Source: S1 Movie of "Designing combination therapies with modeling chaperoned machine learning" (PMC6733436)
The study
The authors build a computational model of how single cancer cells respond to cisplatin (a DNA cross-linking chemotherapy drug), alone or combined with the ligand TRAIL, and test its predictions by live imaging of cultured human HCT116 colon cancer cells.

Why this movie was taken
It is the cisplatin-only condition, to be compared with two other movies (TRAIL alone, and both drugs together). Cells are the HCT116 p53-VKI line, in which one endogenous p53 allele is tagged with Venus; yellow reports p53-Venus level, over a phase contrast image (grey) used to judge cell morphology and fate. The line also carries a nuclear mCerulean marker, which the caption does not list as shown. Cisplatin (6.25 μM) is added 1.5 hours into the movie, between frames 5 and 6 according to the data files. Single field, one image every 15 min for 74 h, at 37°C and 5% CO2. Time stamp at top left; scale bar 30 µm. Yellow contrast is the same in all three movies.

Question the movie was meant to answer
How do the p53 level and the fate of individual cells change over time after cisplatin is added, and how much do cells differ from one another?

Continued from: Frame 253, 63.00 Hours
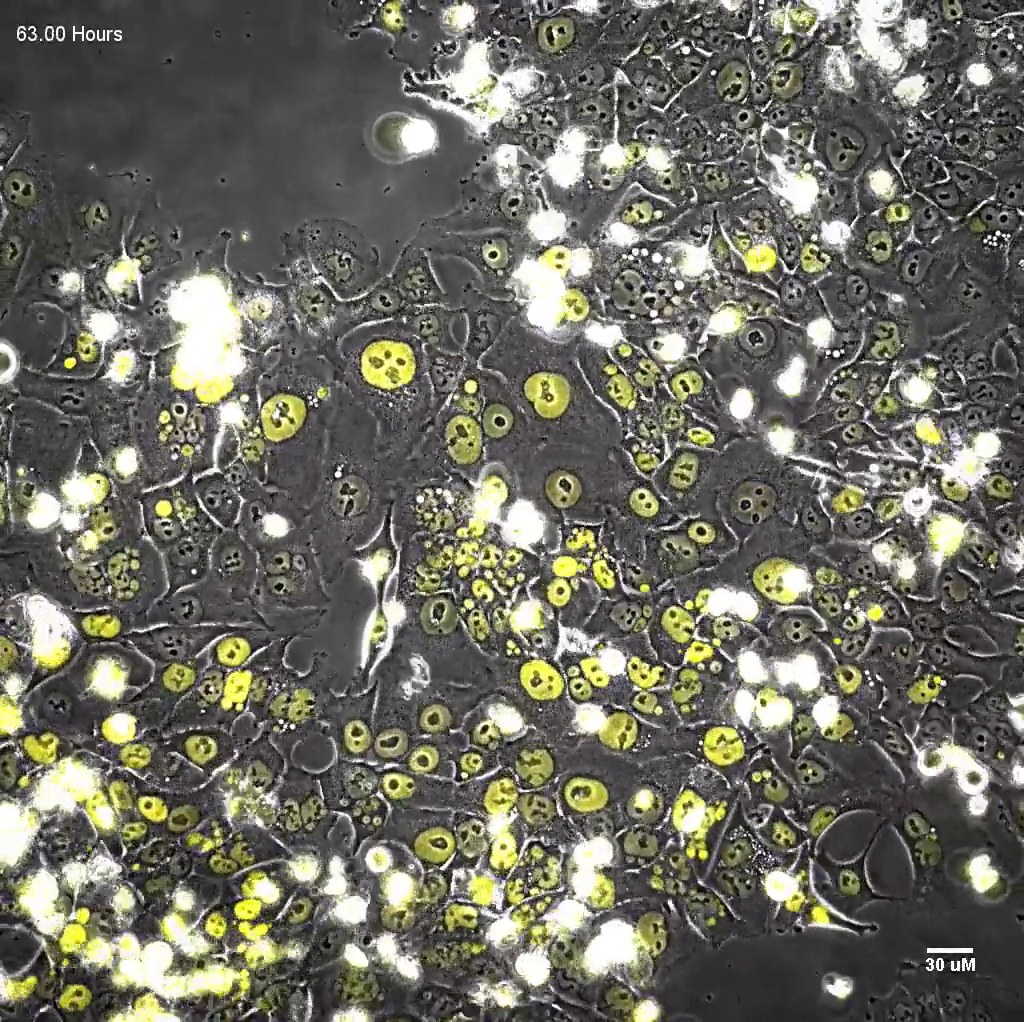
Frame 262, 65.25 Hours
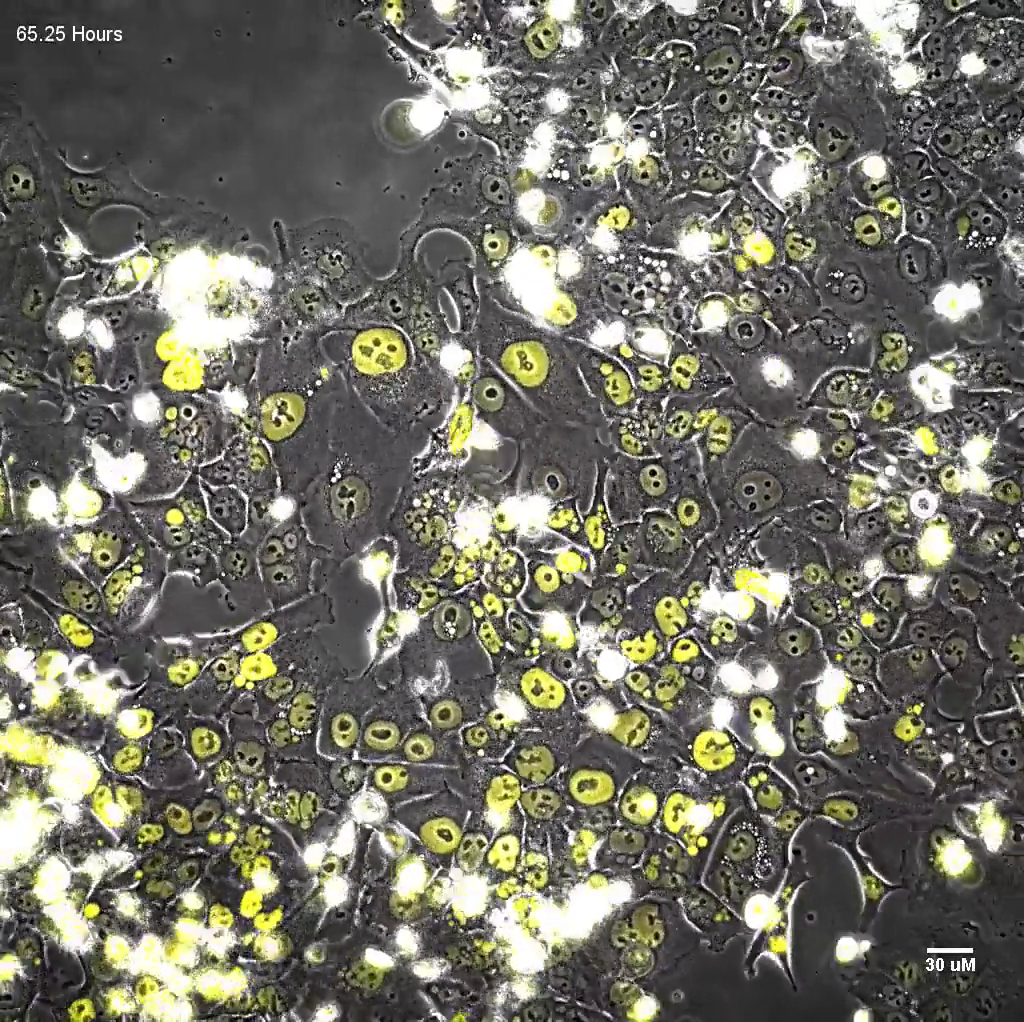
Two more p53-bright cells that had stayed flat suddenly lose their spread shape. At the centre-right, a cell with a large p53-bright nucleus stays spread through 64.75 h, then contracts to a refractile, compact body by 65.25 h. Just below the giant nucleus, another p53-positive cell pulls into a wedge by 65.0 h. Such quick collapse after long survival would fit a switch-like death step, but many earlier rounding cells recovered, so both fates remain open.

p53 also falls without death: right of centre, one spread nucleus drops to about a third of its signal between 63.0 and 64.5 h, too fast for dilution, while nearby nuclei hold theirs. Restored MDM2-driven degradation could explain this local drop. The giant nucleus has begun a slower decline, about a fifth below its peak near 57 h.

Division continues among p53-faint cells in the left-hand sheet. One retracts and rounds by 64.25 h, leaving a lasting gap, and elongates by 65 h. Just below it, another rounds by 64.5 h, is two-lobed at 64.75 h and is flattening by 65.25 h. The lower-right gaps merge into an open bay.

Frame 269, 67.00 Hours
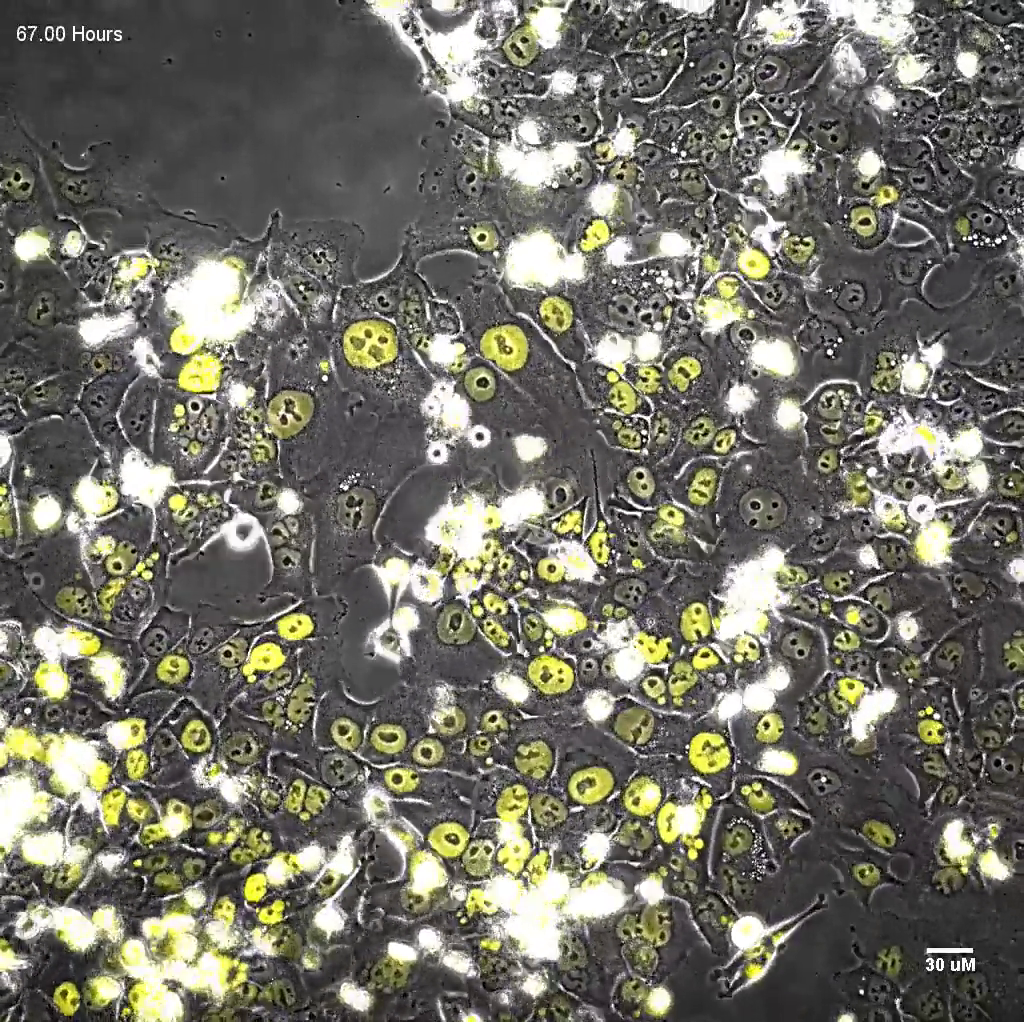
The two p53-bright cells left unresolved in my last note now look committed to death. Below the giant nucleus, the wedge-shaped cell becomes rough and blebbing by about 66 h, loses its clear p53-Venus nucleus, and leaves a granular mass with rounded bodies by 67 h. At the centre-right, the contracted cell likewise expands into a rough, irregular mass by 66 h. Neither re-flattens, which fits apoptosis: caspases drive blebbing, and Venus may be lost as the nucleus breaks up or its membrane leaks, although phase glare could also hide it. A third p53-bright cell, at the far right, turns rough by about 66.5 h, its fate still open.

Faulty mitosis may only postpone collapse. The central cell that re-spread near 62 h with many small p53-positive nuclear bodies contracts between 66.5 and 67.0 h, and its retraction opens a gap in the sheet beside the debris. At the lower-right bay, a drawn-out p53-positive cell appears to re-spread along the right margin, while the branched cell swings into a spindle. The giant nucleus stays intact, its p53-Venus about a quarter below peak, so long-held p53 still permits survival.

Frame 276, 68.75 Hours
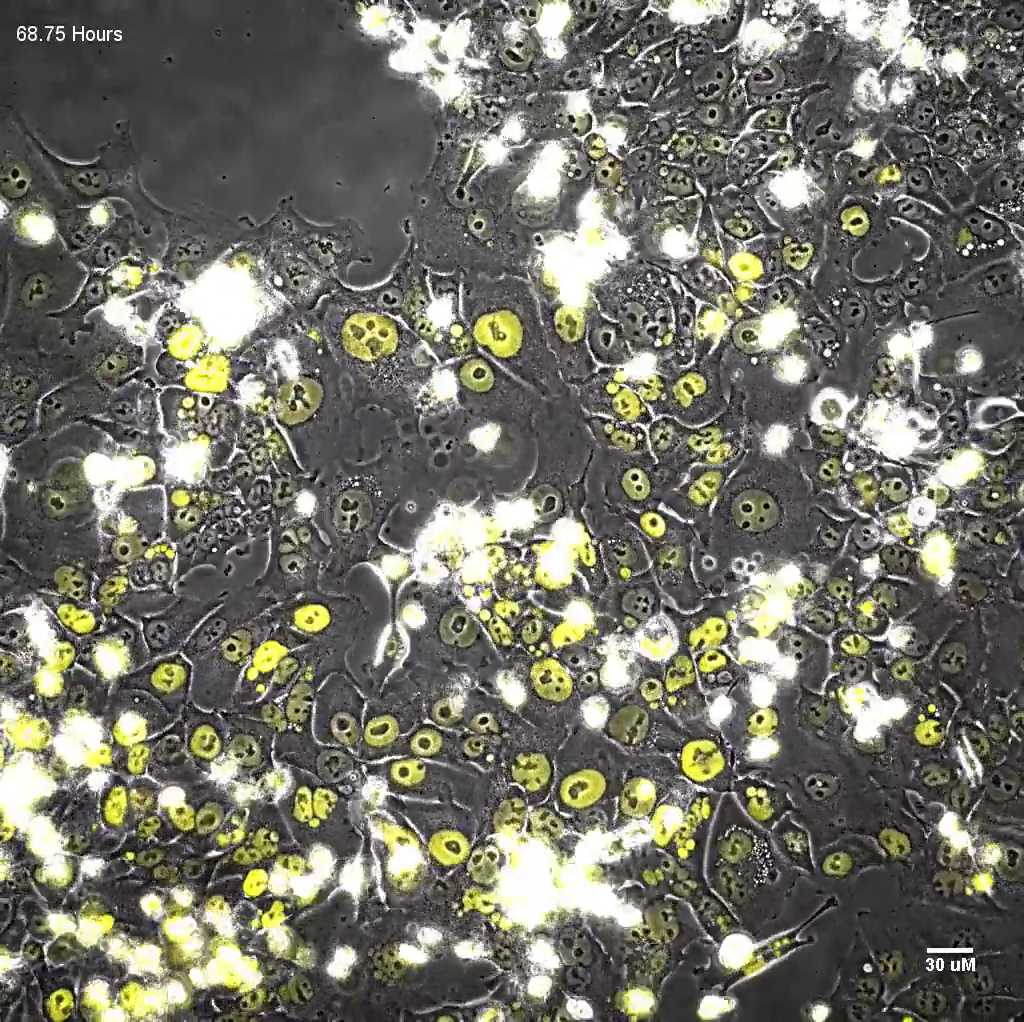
Death still arrives abruptly in cells that have held p53 for a long time. Between the top and central colonies, a p53-bright cell keeps a clear nucleus through 68.25 h, turns rough by 68.5 h and disappears into a refractile mass by 68.75 h, probably apoptosis. The far-right cell left unresolved in my last note stays rough and loses its visible p53-Venus between about 68.0 and 68.5 h, which favours death, though phase glare could hide the signal.

A neighbour of that cell behaves differently: flat with several small nuclear bodies, it retracts at 68.25 h and is smoothly round by 68.5 h. It is probably entering another mitosis with already scrambled chromosomes, although early death remains possible. A p53-positive central cell also rounds, fate open.

Survivors now spread over most of the gap beside the central debris and narrow the left-hand gap, so these losses are being partly repaired. The giant nucleus stays intact but has lost about a third of its peak p53-Venus, while a large neighbour to its right, which brightened later, stays near its brightest. The decline is therefore specific to the cell.

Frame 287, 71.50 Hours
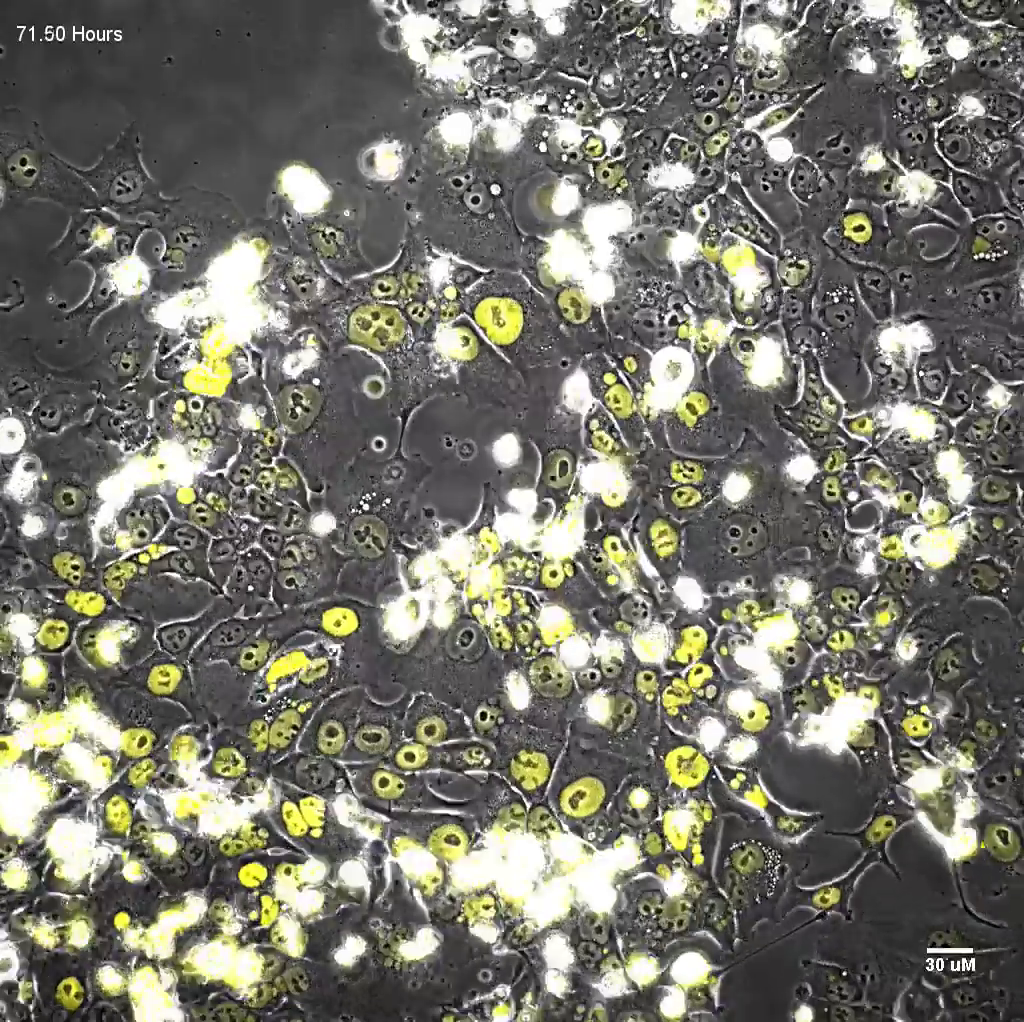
The system is still splitting late: cells leave rounding episodes, p53 declines in some survivors, and tissue tears elsewhere. The rounded neighbour of the far-right cell flattens by 69.25 h and shows several small, weakly p53-positive nuclear bodies, favouring brief, faulty mitosis over death. At the centre-right, a large cell is round by 69.75 h and stays smooth through 71.5 h, perhaps delayed in mitosis. A loose refractile body passes over a nearby p53-positive nucleus at about 71.0 h, but the nucleus is visible again by 71.25 h, so that cell has not collapsed.

The giant nucleus, recognisable by its several nucleoli, has now fallen below half of its peak p53-Venus, while its large right-hand neighbour stays bright. Both remain spread, so illumination is an unlikely cause, and renewed MDM2-driven degradation could explain it. Two other broad nuclei fade as well, one of them to the left of the giant nucleus over roughly ten hours.

Neighbours cover the gap left by a thin central cell, but the gap above it reopens, so that repair was not durable. At the lower right, cells retract quickly between 70.5 and 71 h, opening a new hole.

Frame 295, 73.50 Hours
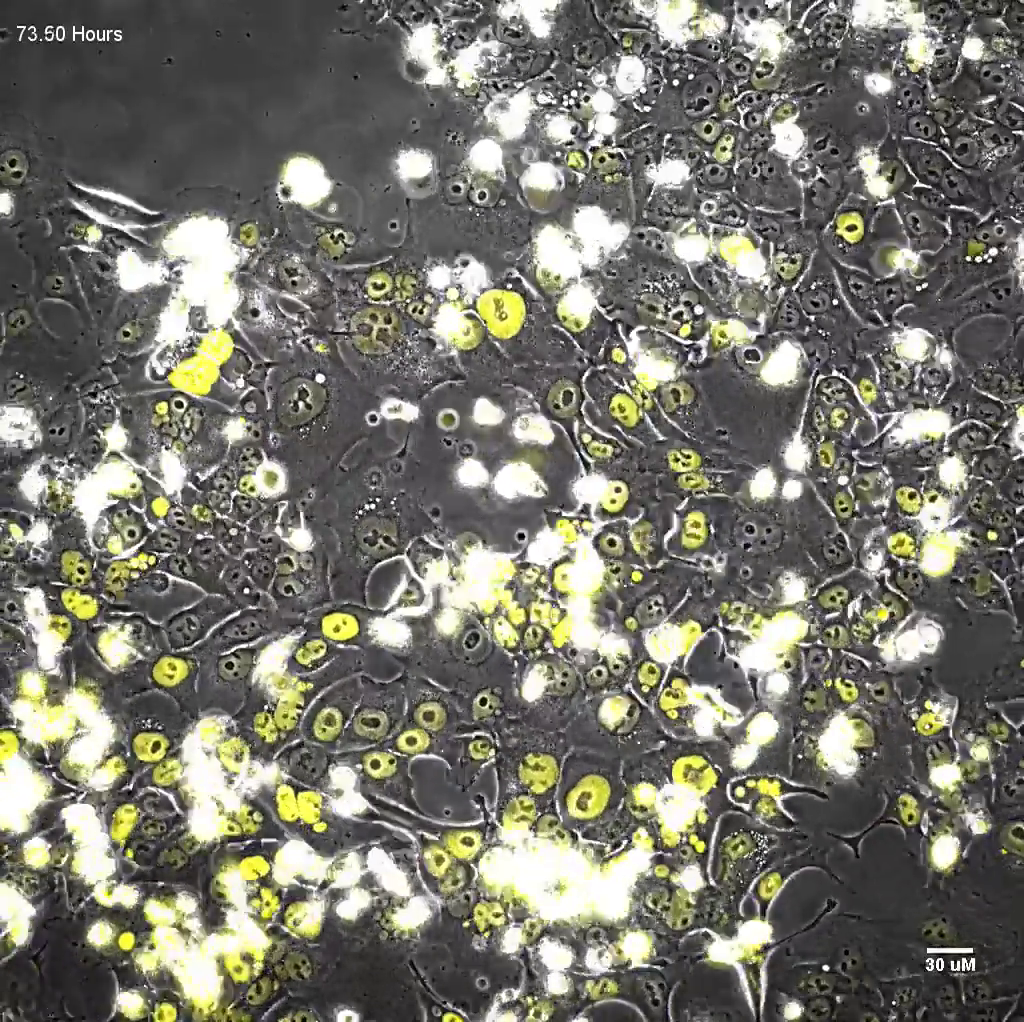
Near the end of recording, the damaged population is still losing adhesion and cells, with no common endpoint. On the small outpost at the left edge, a cell that had stayed flat through 73.25 h becomes a refractile spindle by 73.5 h, an abrupt loss of spreading that could precede mitosis, migration or death. New gaps open at the right margin, where a cell has contracted, and in the lower central sheet.

In the left-central sheet, a lobed p53-bright nucleus gives way to rough, refractile material after about 72.5 h, probably death, though glare may hide it. Swollen, translucent bodies with weak Venus drift among the refractile ones; ballooning like this fits dead cells losing membrane integrity (secondary necrosis).

The giant nucleus dims further, to about a quarter of its peak p53-Venus, while its right-hand neighbour holds its highest level. That contrast supports a cell-specific p53 decline rather than fading of the image. The smooth centre-right cell is now obscured by rough material, its fate unresolved. Roughly 72 h after cisplatin, p53-bright and p53-faint cells both still survive.

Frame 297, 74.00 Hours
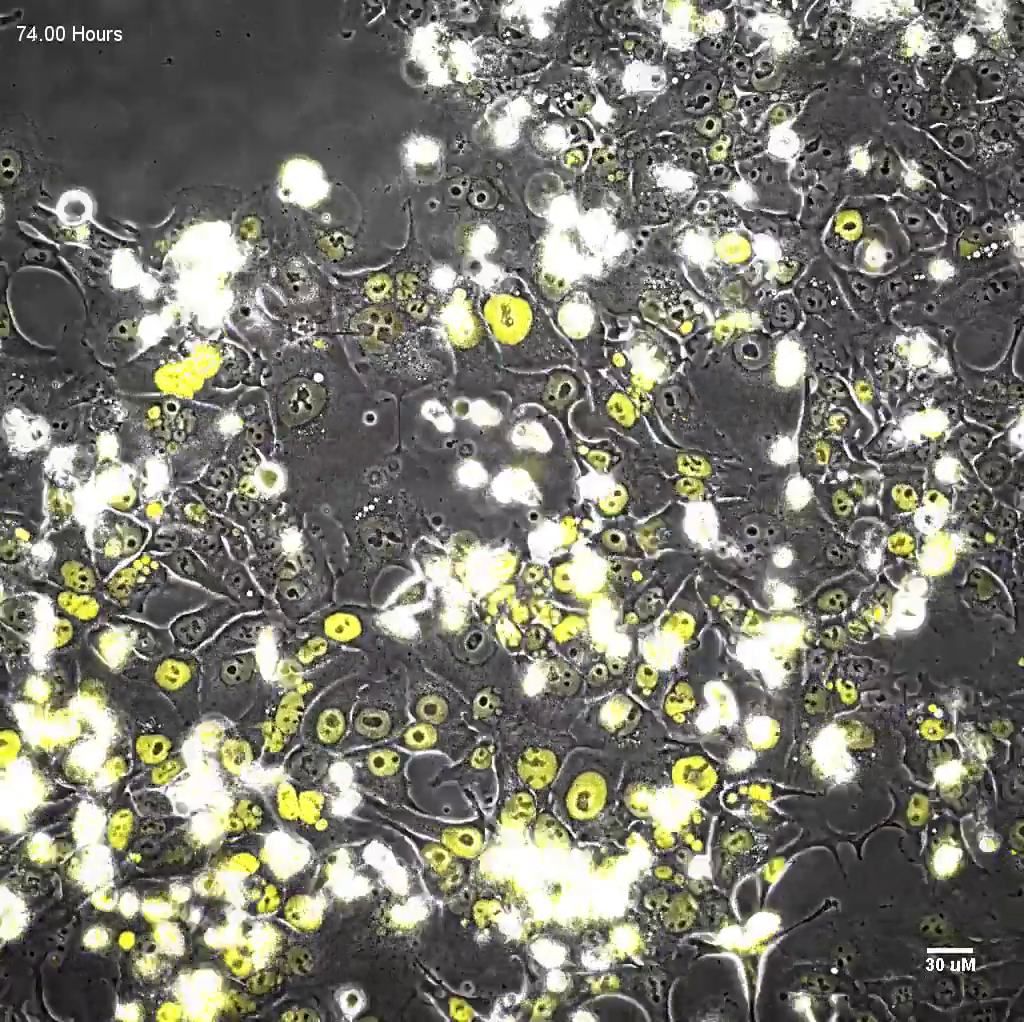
The population ends the recording as it has behaved for days, with single cells abruptly leaving a long, stable flat state. In the right-central sheet, a cell with a p53-bright nucleus is still spread at 73.50 h, contracts around that nucleus by 73.75 h, and is a refractile body hiding it by 74.00 h. This could be a switch-like death step, but similar cells have re-spread after faulty mitosis, so its fate stays open.

On the left outpost, the spindle-shaped cell becomes smoothly round within half an hour, without visible blebbing. That favours mitotic entry over my other options, although no division is seen, and the gap beside it widens as the sheet pulls back.

The giant nucleus is still spread and intact but keeps only about a fifth of its peak p53-Venus, beside a large neighbour that stays bright. Nearly 73 h after cisplatin, p53-bright and p53-faint cells coexist as survivors, and a cell can outlive its own p53 peak, so p53 level at one moment does not predict fate here; its history, remaining damage and each cell's apoptotic threshold probably matter too.

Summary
Cisplatin cross-links DNA. From other work, damage signalling then frees p53 from MDM2, and p53 can drive both arrest and death. Here, p53-Venus is low but already uneven at 0 h, and one cell has a fragmented, Venus-positive nucleus before the drug. After drug addition (about 1.0 to 1.25 h on the clock), p53 rises unevenly by 10.5 h and is raised in most central and lower-left nuclei by 19.75 h. Many cells divide in the first 10 h. Rounding is then scarcer to about 29 h, consistent with arrest, but not absent: cells complete division at 13 to 14.5 h and 19 to 21 h. From about 30 h cells round more often: some divide, some re-flatten with several small p53-positive nuclear bodies, probably after faulty mitosis, and others bleb and collapse. By 74 h, refractile, probably dead cells lie among enlarged survivors. The giant nucleus followed from 29 h peaks near 57 h and falls to about a fifth of its peak by 74 h, while a large neighbour that brightened later stays bright.

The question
Partly answered. p53 rises over roughly 5 to 30 h (10.5, 19.75 and 29.00 h frames), stays high in many cells and falls in others. Single cells differ widely: bright and faint neighbours coexist at 29.00, 54.50 and 74.00 h. Fates include long survival, faulty mitosis, apparently clean division (41.25 to 42.75 h, 57.5 to 59 h) and probable apoptosis (66 to 67 h, 68.5 to 68.75 h). High p53 occurs in survivors and dying cells, so its level alone did not visibly predict fate. In the TRAIL-only movie, at the same contrast, the Venus-positive area only about doubles by 29 h, against a more than tenfold rise here, which ties the rise to cisplatin, although that movie started with more positive nuclei. Crowding and glare hide many endpoints, no death marker is shown, and there is no untreated control.

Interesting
1. p53 falls in large, attached nuclei at very different speeds: within about two hours in two cells (55 to 57 h and 63 to 64.5 h), but over some 16 h in the giant nucleus. Fast falls argue against dilution; repair and renewed MDM2 control are plausible. Sure of the dimming, unsure of the cause. Test: integrate Venus per nucleus using mCerulean, stain γH2AX, and block MDM2 with nutlin.

2. The top colony stays mostly faint while the lower colonies brighten (29.00 h). Related cells may inherit a damage response, or illumination may be uneven. Low confidence. Test: correct illumination, trace lineages, and measure adducts and total p53 by immunostaining.

3. Cells with many small p53-positive nuclear bodies can survive for hours: one, formed before the drug, lasts to at least 29 h, whereas another re-spreads near 62 h and contracts by 67 h. p53 in these bodies suggests enclosed chromatin that can retain it. Moderately confident of faulty mitosis; apoptotic fragmentation is the alternative. Test: image H2B, tubulin and a caspase reporter, and stain lamin.

